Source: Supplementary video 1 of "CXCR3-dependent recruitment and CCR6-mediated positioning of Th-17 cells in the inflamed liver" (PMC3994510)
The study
The authors examine IL-17-secreting T cells (CD4 Th17 and CD8 Tc17) from human liver, and use intravital microscopy in mice to test which chemokine signals affect their entry into and position within the liver.

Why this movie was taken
It is one of four intravital movies, covering two mouse liver injury models (carbon tetrachloride, CCl4, chronic; concanavalin A, acute), each with and without antibody against the chemokine CXCL10 (IP-10). According to its caption this one is the CCl4 model, with no IP-10 block mentioned. C57BL/6 mice received repeated intraperitoneal CCl4 over several weeks. Mouse Th17 cells generated in culture were labelled with the green dye CFSE, 5 million were infused, and the vessels of the liver were filmed with a CCD camera. Green spots of cell size are expected to be CFSE-labelled cells; the paper names no marker for the dimmer green background. Single panel, 233 frames, scale bar 100 µm. No clock is printed and the frame interval is not stated.

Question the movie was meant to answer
How do infused Th17 cells behave in the hepatic sinusoids of a CCl4-injured liver, and do they adhere there?

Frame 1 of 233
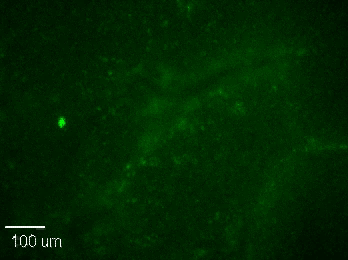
The liver here has been scarred by repeated CCl4, a toxin that hepatocytes around the central veins convert into a damaging radical. Blood from the portal vein and hepatic artery drains through sinusoids, low-shear capillaries barely wider than a lymphocyte and lined by fenestrated endothelium, into the central veins. In other work, T cells often stop here with little rolling, using integrins such as LFA-1 and α4β1 to bind ICAM-1 and VCAM-1, while chemokines on the endothelium activate those integrins. CXCL10, which acts through CXCR3, is the candidate signal in this study. With no block mentioned, this movie should show how infused Th17 cells behave when that signal is available.

At the start, one strongly CFSE-bright body, probably a Th17 cell, lies in the parenchyma. It spans roughly 20–30 µm, more than a single lymphocyte, so scattered light or a small clump may enlarge it. Its compact outline fits a slow or arrested cell, but one frame cannot separate adhesion from passage or physical trapping. The dim bands and specks have no named marker; tissue autofluorescence, larger vessels or scar are possible sources, and I would not count the specks as Th17 cells. Sinusoid walls are not resolved.

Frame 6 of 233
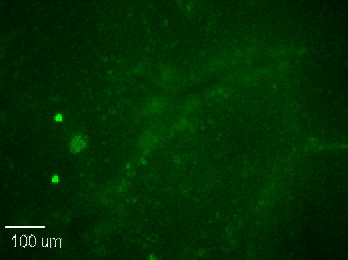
Infused Th17 cells are arriving through the sinusoids and probably being caught within them. The first cell was still moving at the start, so its compact outline did not mean arrest: it shifts about 15 µm, tightens and then holds its place. A second cell enters as a faint, blurred body and covers about 30, 30 and 20 µm in successive frames before nearly stopping, sharp and bright, about 150 µm from the first. A third, still blurred, is approaching on a similar heading.

The sharpening probably reflects cells rising from deeper tissue into focus, not gaining CFSE. The abrupt slowing fits integrin-mediated capture, possibly triggered by chemokine, but a narrow sinusoid or local stasis could also stop a cell, and the second has held only briefly.

Another dim body moves toward the dark curved band, then fades, so at least one faint patch in the first frame was probably an out-of-focus labelled cell.

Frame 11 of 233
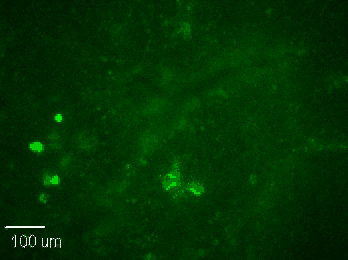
More Th17 cells are reaching the sinusoids, but only some stop. The two caught earlier stay within about a cell's width through all six frames while a third travels between them, which argues against complete stasis in this region and makes firm adhesion more likely, though physical trapping remains possible. The third cell sharpens as it comes into focus yet keeps advancing, roughly 15–30 µm per frame, so it has not arrested; its uneven pace would suit brief wall contacts or squeezing through narrow sinusoids.

Below the second cell, another labelled body appears and creeps onward, with fainter ones behind, probably later arrivals from the infused pool. A separate group gathers near the middle of the field: one body appears and holds for three frames beside a larger, changing patch. At 40–80 µm, these are too large to be single lymphocytes and probably combine several cells or blur. Local accumulation could reflect adhesive endothelium or a shared flow path; chemokine dependence is untested here.

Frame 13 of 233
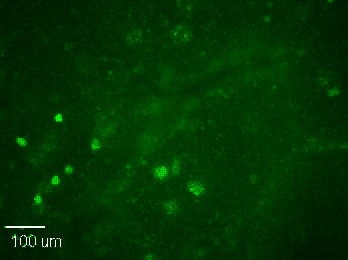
More Th17 cells are entering the sinusoids while the two earliest arrivals stay put, so stable arrest and onward travel coexist within about 200 µm. The third cell still has not arrested: it moves roughly 20 and then 15 µm. The cell touching the second one separates from it, creeping about 20 µm and then, if I follow it correctly, some 40 µm. Another labelled cell now sharpens on the opposite side, leaving a row that suggests a shared sinusoidal route. If so, the second cell is not plugging the vessel, which favours adhesion to the endothelium over trapping, but the walls remain unseen and these could be parallel channels.

The large patch in the central group resolves into two bodies, with a third body appearing below, supporting a local group of several cells; its steadier neighbour stays. Fresh bodies also appear at distant sites, so delivery is spread across several vascular paths. Whether CXCL10 selects the arresting cells remains untested here.

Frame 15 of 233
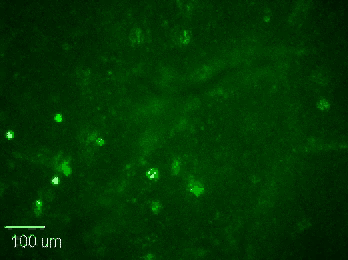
Th17 cells are still splitting into arrested and travelling populations, now within the central group. Two of its bodies hold position, but the largest one tightens as it shifts about 25 µm, and the lower one covers nearly 40 µm, both toward the early arrivals. I called this a local accumulation, but part of it is through-traffic, so only some of these cells can be adhering.

The first two cells remain fixed, so arrest outlasts the passage of several neighbours. The third advances a steady 15–20 µm per frame, showing that flow continues nearby. In the row beside the second cell, the one that had jumped ahead slows to a 5–10 µm creep and looks elongated, though a fainter body beside it may create that shape. The cell on the other side holds, then broadens abruptly, probably as a blurred follower overlaps it. That pile-up could mean shared adhesive endothelium or a narrowed channel, so trapping regains some weight there.

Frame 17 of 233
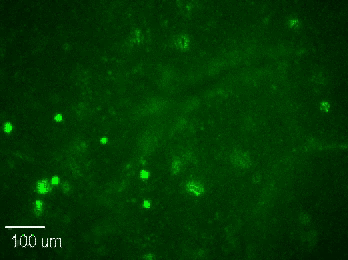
Th17 cells keep travelling past one that has arrested, which favours adhesion at this site. The blurred body upstream of the second cell overlaps it, then emerges downstream, covering about 40 and then 30 µm, while the second cell stays put and remains distinct. Two bodies were close together before the overlap, so I cannot be sure which one passed. This weakens my last note's case for trapping by a narrowed channel, although a parallel sinusoid at another depth could also carry the passing cell. The elongated cell ahead holds its place, and the first cell is still fixed.

Other cells are slowing without stopping. The lower cell of the central group sharpens and drops to 10–15 µm per frame, and its neighbour keeps pace at about 10 µm. The third cell moves only about 6 and then 14 µm. Such creeping could reflect weak wall contacts, slower local flow or a tight fit. New, initially blurred bodies also appear elsewhere, so delivery continues.

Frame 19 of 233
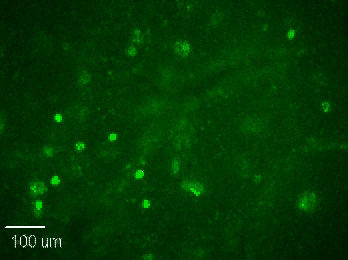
Two more Th17 cells have probably joined the arrested fraction. The large body that emerged past the second cell covers a further 20 µm or so and then holds close beside it. The lower cell of the central group, which last time was slowing without stopping, now shifts by no more than a few micrometres over both steps. Its neighbour still creeps about 8 µm per frame, so flow or crawling continues close by. This gradual braking could reflect strengthening integrin bonds or a tightening fit, and one or two steps is a short hold. The first two cells remain fixed.

The cell at the field's edge, which I take to be the third, blurs and is leaving without having arrested. Another compact cell creeps 10–15 µm per frame away from the early arrivals, opposite to the central group's creeping cell. Opposed headings suggest differently directed sinusoids, or crawling independent of flow, known for natural killer T cells in sinusoids (PMC4438604); vessel direction is not visible here.

Between the early arrivals, a faint patch sharpens into a cell that then shifts only about 7 µm, while a blurred one nearby covers some 30 µm. Other bodies brighten at distant sites, so delivery continues.

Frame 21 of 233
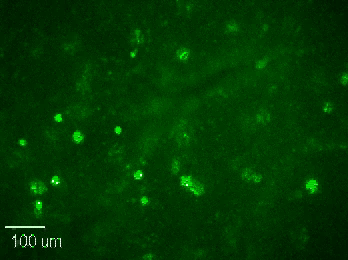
Th17 cells are braking at new sites while others run free, so arrest remains selective. The blurred cell passing between the early arrivals moves about 40, then 25 µm, sharpening as it slows. A large labelled body at a distant site likewise tightens while its steps fall from about 30 to 12 µm. This deceleration could reflect growing wall contact, or simply entry into slower, narrower sinusoids; neither has stopped.

By contrast, a sharp cell elsewhere moves about 30, then 70 µm, elongating and dimming, as if swept into faster flow or released from a weak contact. The first two cells remain fixed, and so does the large body that stopped beside the second.

I placed the central group's lower cell in the arrested fraction too early: after one more still step it shifts about 8 µm, while its creeping neighbour has nearly stopped. Slow contact therefore looks reversible here. The cell creeping away from the early arrivals keeps roughly 11 µm per frame but changes heading, consistent with a bending sinusoid or active crawling.

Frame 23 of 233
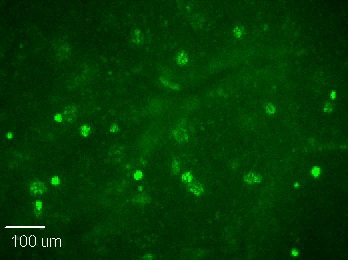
Th17 cells are braking at several separate sites while one is swept onward, so the slowing is local to each cell. Three recently arrived cells, far apart, drop from about 23 to 5, 19 to 4 and perhaps 40 to 9 µm per frame, sharpening as they slow. In those same steps another small cell runs about 45, then 75 µm toward the dark curved band, its image drawn out, probably by motion during exposure. A general fall in blood flow would not speed that cell up, so wall contact or tight sinusoids fit better. Part of the apparent slowing could be cells rising toward the surface. The band may mark a draining vein, though this is a guess.

The two early arrivals remain fixed. The cell that passed between them still eases, to about 22 and then 15 µm, without stopping. At the far edge, an incoming cell slows from roughly 29 to 20 µm as it nears a stationary one, which may share its sinusoid.

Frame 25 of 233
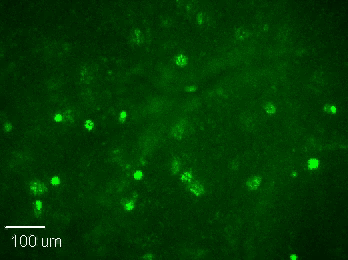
Th17 cells are braking and restarting on different schedules, so slow contact remains reversible, while the fixed cells, including the earliest arrivals, hold. In the second step a dim cell that had shifted only about 6 µm moves some 34 µm and sharpens, if it is the same cell. One near the opposite edge goes from roughly 5 to 17 µm. Release from weak bonds, a widening channel or a pulse of local flow could each explain this.

Several others slow in that same step. Two neighbours on parallel courses drop together, from about 16 to 6 and 18 to 9 µm, so I overstated that slowing is local to each cell: shared regional flow probably contributes.

The incoming edge cell stretches, drops from about 24 to 13 µm and draws level with the stationary one without displacing it, so they may lie in separate channels or at different depths. The fast cell slows to about 33, then 20 µm at the dark band, giving my draining-vein guess no support.

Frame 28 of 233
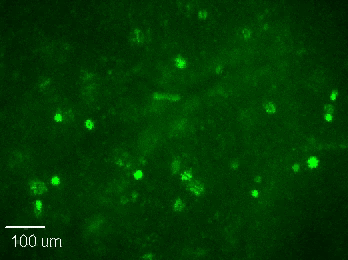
Two slow Th17 cells break loose and are swept off in different directions, so even a compact, slow-moving cell here is not stably adherent. One first shifts about 15 µm, then becomes a bent and finally a straight streak some 45 and 65 µm long. Motion during exposure probably draws it out, so the bend traces the channel it follows. The other shifts about 13 µm, then streaks some 50 µm away from the nearby fixed cell and blurs, perhaps going deeper. Bond rupture, local flow or a widening channel could each release them.

The first runs toward the dark band, along which the earlier fast cell has just streaked about 60 µm; a dim body then holds near that streak's end. This revives my draining-vein guess, which I dismissed too soon, though it remains unproven.

Elsewhere, one cell sharpens and brakes to about 5 µm per frame. At the edge, a cell creeps past its stationary neighbour while another enters behind. The longest-held cells stay fixed.

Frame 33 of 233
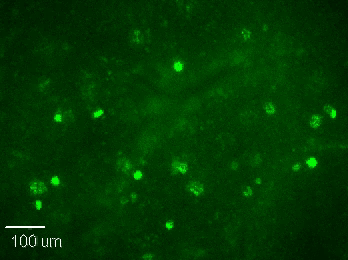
Several Th17 cells that had held or barely moved now restart close together, so a pause of a few frames is still not stable arrest. One holds, then shifts about 8 and 24 µm, elongating along its path. Another leaves its larger neighbour, mainly in a final step of nearly 20 µm, and a compact cell elsewhere moves about 14 µm, then blurs. Their near-synchrony fits a local rise in flow loosening weak contacts, but active crawling is possible. The response is not uniform: in those same steps a cell below the central group brakes from about 18 to 13 to 5 µm and sharpens. The longest-held cells stay fixed, so they are probably held more firmly, by adhesion or a tight fit.

At the edge, a newcomer slows beside a dim stationary body, then passes it, so that body does not seem to block the route. A deep, blurred body moves toward the dark band and probably becomes the faint streak beside it, modestly supporting the draining-vein guess.

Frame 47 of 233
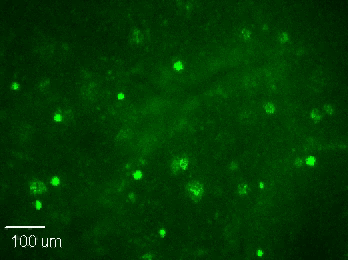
Th17 cells are converting from travelling to arrested at several separate sites, and some twenty bodies, sharp and dim, now hold their places. The elongated cell that restarted last time runs about 55 µm, slows over a further 15 µm, then rounds up and holds for the last seven frames or more. The cell braking below the central group creeps about 25 µm and also stops, so that deceleration did end in arrest. Two newcomers, near opposite margins of the field, stop soon after appearing.

These stops fall close together, so reduced regional flow could contribute. A fresh cell nevertheless crosses the far region at roughly 25 µm per frame, stretching and passing a dim stationary body, which argues against general stasis. Another cell creeps in, pauses for about five frames, then moves on some 45 µm toward a held cell and is lost, so a pause is still not arrest. Integrin-mediated adhesion fits the longer holds, but tight sinusoids remain possible.

At the edge, the incoming cell overlaps a slower one, then a body briefly separates and is lost; whether it passed or displaced its neighbour is unclear. The longest-held cells stay fixed.

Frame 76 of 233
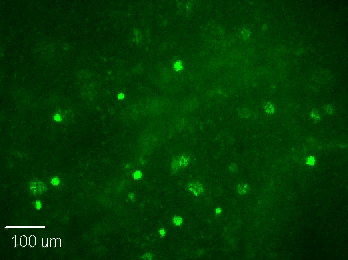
Most of the Th17 cells in view are now durably arrested: some eighteen bodies, sharp and blurred, keep their places through all 29 frames. That outlasts the reversible pauses seen earlier and strengthens the case for firm adhesion, though tight trapping would also hold them.

A smaller fraction still turns over. A compact cell at the near edge of the field vanishes early, and both newcomers that had stopped near the margins leave, one of them dimming, broadening and shifting about 10–15 µm first. As its neighbours stay bright, bleaching is unlikely, and nothing here shows it crossing the endothelium.

New cells replace them. One appears below the central group and holds for some 25 frames, while a second sharpens as it moves some 45 µm within a few frames and rounds up, too recently to call arrested. A third shows a weak contact giving way: a blurred cell lingers for nearly twenty frames within about 40 µm of the held cell nearest the dark band's end, creeps up against it, then is drawn into a streak some 60–70 µm long and swept along the band within three frames, leaving its neighbour in place. Fast flow therefore persists, and general stasis does not explain the arrests.

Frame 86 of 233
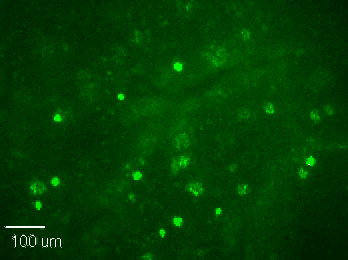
Th17 cells keep accumulating in this injured liver: nearly all the bodies in view hold their places for ten more frames, while three more arrive and none clearly leaves. Next to a held cell toward the far margin, a faint newcomer sharpens as it advances, covers about 17 µm in one step, and brakes to almost no movement roughly 40 µm from that cell. Slowing so close to a held cell could reflect a locally adhesive stretch of endothelium or a narrowing sinusoid; it is too recent to call arrested.

Two broader, dim bodies, one just above the central group and one about 100 µm from the held cell beside the dark band, appear and then stay put for the last few views. At 40–60 µm they are probably out-of-focus cells or small clumps, so lodging may occur at depth too.

No fast streak runs along the dark band in these ten frames. The newcomer's travel is the evidence that flow has not stopped.

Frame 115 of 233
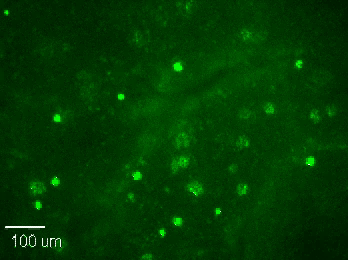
Th17 cells now form a largely stable arrested population: just over twenty bodies, sharp and blurred, keep their places for another 29 frames. That duration fits firm adhesion, although tightly wedged cells would look the same.

Exchange continues around them. The newcomer that braked beside a held cell stays for about fifteen frames, then shifts into contact and merges with it in the image for some six frames. A compact body then emerges on the opposite side, moves off by roughly 10–30 µm per frame and reaches the edge of the field within five frames. The newcomer probably passed its neighbour by crawling or renewed flow, but the two could have swapped places. Either way, stopping there was reversible, and the site is not plugged.

The broad body near the dark band shifts about 60 µm toward the band, brightens and disappears, so I was wrong to count it as lodged at depth; the one above the central group remains. A streak some 65 µm long also runs into the band and fades along it within three frames, which supports a vessel carrying cells away. Dim bodies appear and vanish between held cells, and three newcomers are in view at the end, too recent to call arrested. Flow and delivery therefore persist, while CXCL10 dependence stays untested here.

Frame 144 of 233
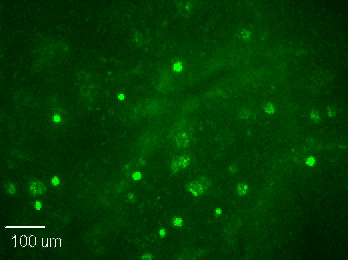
Arrest and slow transit of Th17 cells are now clearly separate behaviours in this liver: just over twenty bodies hold for 29 more frames, while the three newcomers I called too recent all fail to stay. Two are gone within about five frames. The third, probably the blurred body beside the central group, sharpens and then creeps some 170 µm along a curved path over about twenty frames. Its pace averages 7–8 µm per frame but is uneven, and it lingers for some five frames about 30 µm from a dim held body without shifting it. It then stretches, speeds up to about 30 µm per frame and is lost. Creeping with a pause suits crawling or repeated weak contacts, and the final run looks like release into flow, though a sinusoid that bends and then widens could give the same sequence.

Two further cells come and go. One drifts up below the central group, slows, then is swept away as a streak. The other enters at the margin near the trio that includes the second arrival, comes within about 55 µm of it, pauses, then turns away and blurs. Only a dim body beside a large held patch joins and stays. Delivery continues, but few newcomers are retained, possibly because suitable sites are limited.

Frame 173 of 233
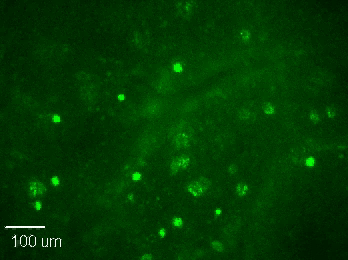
The liver keeps its arrested Th17 population while almost everything newly delivered passes through: just over twenty bodies hold for another 29 frames, and the dim body beside the large held patch is still there. Sustained retention fits firm adhesion, with tight wedging not excluded.

Blood flow evidently persists among them. Near the central group a blurred cell appears, sharpens while moving about 10–15 µm per frame for a few frames, then is drawn into a streak about 50 µm long some 55 µm from a held cell and swept off in the next frame. That sequence fits brief wall contact giving way to flow. The loose body beside the trio of early arrivals is gone within five frames, so it had not arrested.

Another newcomer behaves differently. Below the lowest cells, a blurred body appears about seven frames in, advances some 20 µm, stays put for about thirteen frames, then moves another 10–15 µm. That stop-and-go pace, far slower than the streak, suits crawling or repeated weak contacts, though fitful flow in a narrow sinusoid could also produce it. The low retention supports limited suitable sites only loosely; CXCL10's role stays untested here.

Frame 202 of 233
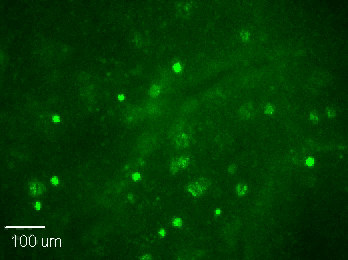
The injured liver keeps nearly all its arrested Th17 cells for another 29 frames, with little exchange around them. Just over twenty bodies stay put, including the dim one beside the large held patch, so long-lasting retention is now the rule for this population. It fits firm adhesion, though wedged cells would look the same.

The stop-and-go newcomer below the lowest cells is gone within five frames, so its long near-stop was another reversible pause. It shifts some 45 µm toward the margin over about four frames, blurring as it goes and moving faster at the end, which fits release into flow or a move to a deeper channel.

Around frame 190, another labelled body appears about midway between two held cells near the dark band. It shifts some 30 µm over five frames, gains contrast as it probably rises into focus, then moves no more than about 3 µm for the last seven. That braking could be new integrin contact or a tight fit, but it is too recent to call arrest. Diffuse signal also strengthens just below it, perhaps deeper labelled cells. Delivery therefore continues sparsely.

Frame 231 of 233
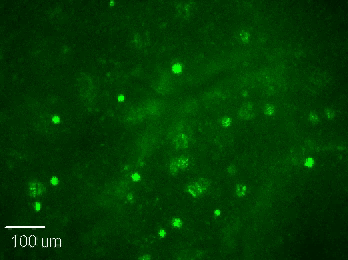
The injured liver ends the movie with just over twenty Th17 cells still held for another 29 frames, while cells around them arrest, crawl or leave. The body that had braked between two held cells near the dark band fades without moving and is gone by about frame 210, so that was another reversible pause. Diffuse signal there strengthens briefly, then fades, perhaps because it slipped deeper.

Another cell does better. It is probably the blurred body seen at 207, which moves some 65 µm by 212, sharpens, and then holds for the remaining 19 frames beside the dim held patch. Integrin adhesion or a tight fit could stop it.

Near the far edge, a small body covers about 60 µm in three frames past a held cell, brakes, then advances only about 1.5 µm per frame over some twenty frames before it is lost at the edge. Braking followed by such slow, steady movement suits wall contact and crawling better than blood flow. At the upper margin, another covers about 45 µm in five frames.

Durable adhesion is thus the best reading for the held cells, with wedging not excluded; CXCL10's role needs the blocked movie.

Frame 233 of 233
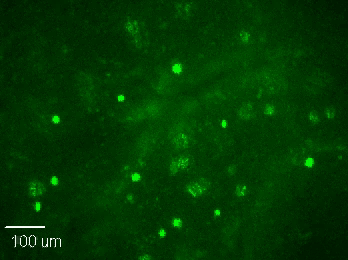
The injured liver keeps nearly all its held Th17 cells to the end, while three loosely associated ones show that attachment, release and delivery still coexist. Close to the dim held patch, a small faint cell shifts only about 7 µm, then runs roughly 30 µm and elongates, consistent with a weak contact giving way to flow or with a widening channel. On the other side of that patch, the cell that had just arrested for some twenty frames shifts about 10 µm and becomes small and bright. Its neighbours look unchanged, so it probably moved up into focus, perhaps by crawling, and even a long-paused cell may not be fixed.

The body at the upper margin moves to the border and is gone. Below it, a broad blurred patch appears about 40 µm from a dim body, probably a deeper arrival seen once.

Across the movie, prolonged arrest is common but not universal. Adhesion is the best explanation, yet neither the integrin nor CXCL10 step was tested here.

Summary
Th17 cells delivered by blood enter the injured liver's sinusoids, slow against or within these narrow channels, and then stay, creep on or are swept away. One bright body was present at frame 1, and many more arrived by frame 17. The first cell shifted about 15 µm, then held from about frame 3 to the end. Early pauses were often reversible: at frame 28 a compact cell broke loose and became a streak about 65 µm long. Even so, some eighteen of the bodies still held at the end had stopped by about frame 45. Only a few more joined, nearly all by frame 90, giving just over twenty, while most later newcomers left. Capture was therefore mostly early and retention long.

In other work, lymphocytes in low-shear sinusoids tether briefly, then chemokine-activated integrins hold them to the endothelium (PMC4155837), and that probably happens here. Real time is unknown because no frame interval is given, and vessel walls, integrins and chemokine were not seen.

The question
The movie answers this partly. Infused Th17 cells arrest for long periods in the CCl4-injured liver, and most of the population in view after frame 47 is held. Frames 16–47 show the shift toward arrest, and frames 47–233 show its persistence. Cells passing held neighbours (frames 15–17 and 100–112) and fast streaks (frames 70–72, 87–89 and 163–164) argue against general stasis. Firm adhesion is the best reading, but tight wedging would look similar, and some dim held bodies may be clumps or deeper cells. Location inside sinusoids is inferred. The movie has no uninjured or CXCL10-blocked comparison within it. In the companion blocked CCl4 movie, filmed over just over a quarter of this area, a few bright cells also lodge and stay, so one field of each cannot show that injury or CXCL10 causes the arrest.

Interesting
1. Retention nearly plateaus after about frame 50: only a handful of cells join later and most newcomers leave, some after pausing for more than ten frames. Adhesive sites could be filling, or the later cells could be fewer or less adhesive. I am fairly sure of the pattern, unsure of the cause. A second, differently labelled infusion, with arrivals and stops counted, would test this.

2. Some cells move slowly for many frames. One averaged 7–8 µm per frame along a curve, unevenly, then stretched and was swept off (frames 118–143); another braked and then crept at about 1.5 µm per frame near the end. This could be crawling in search of an exit site or an antigen-presenting cell; natural killer T cells crawl in sinusoids independently of blood flow (PMC4438604). Confidence is moderate, since slow flow could mimic it. Timed imaging with labelled plasma and endothelium, with and without LFA-1 block, would separate them.

3. Fast streaks repeatedly run toward the dark curved band from different sides, and those followed along it head the same way (frames 22–31, 50–51, 70–72 and 87–89). It might be a draining vein carrying away unretained cells. Confidence is moderate. A plasma tracer would show its flow direction, and staining the same region afterwards could identify the vessel and nearby scar.

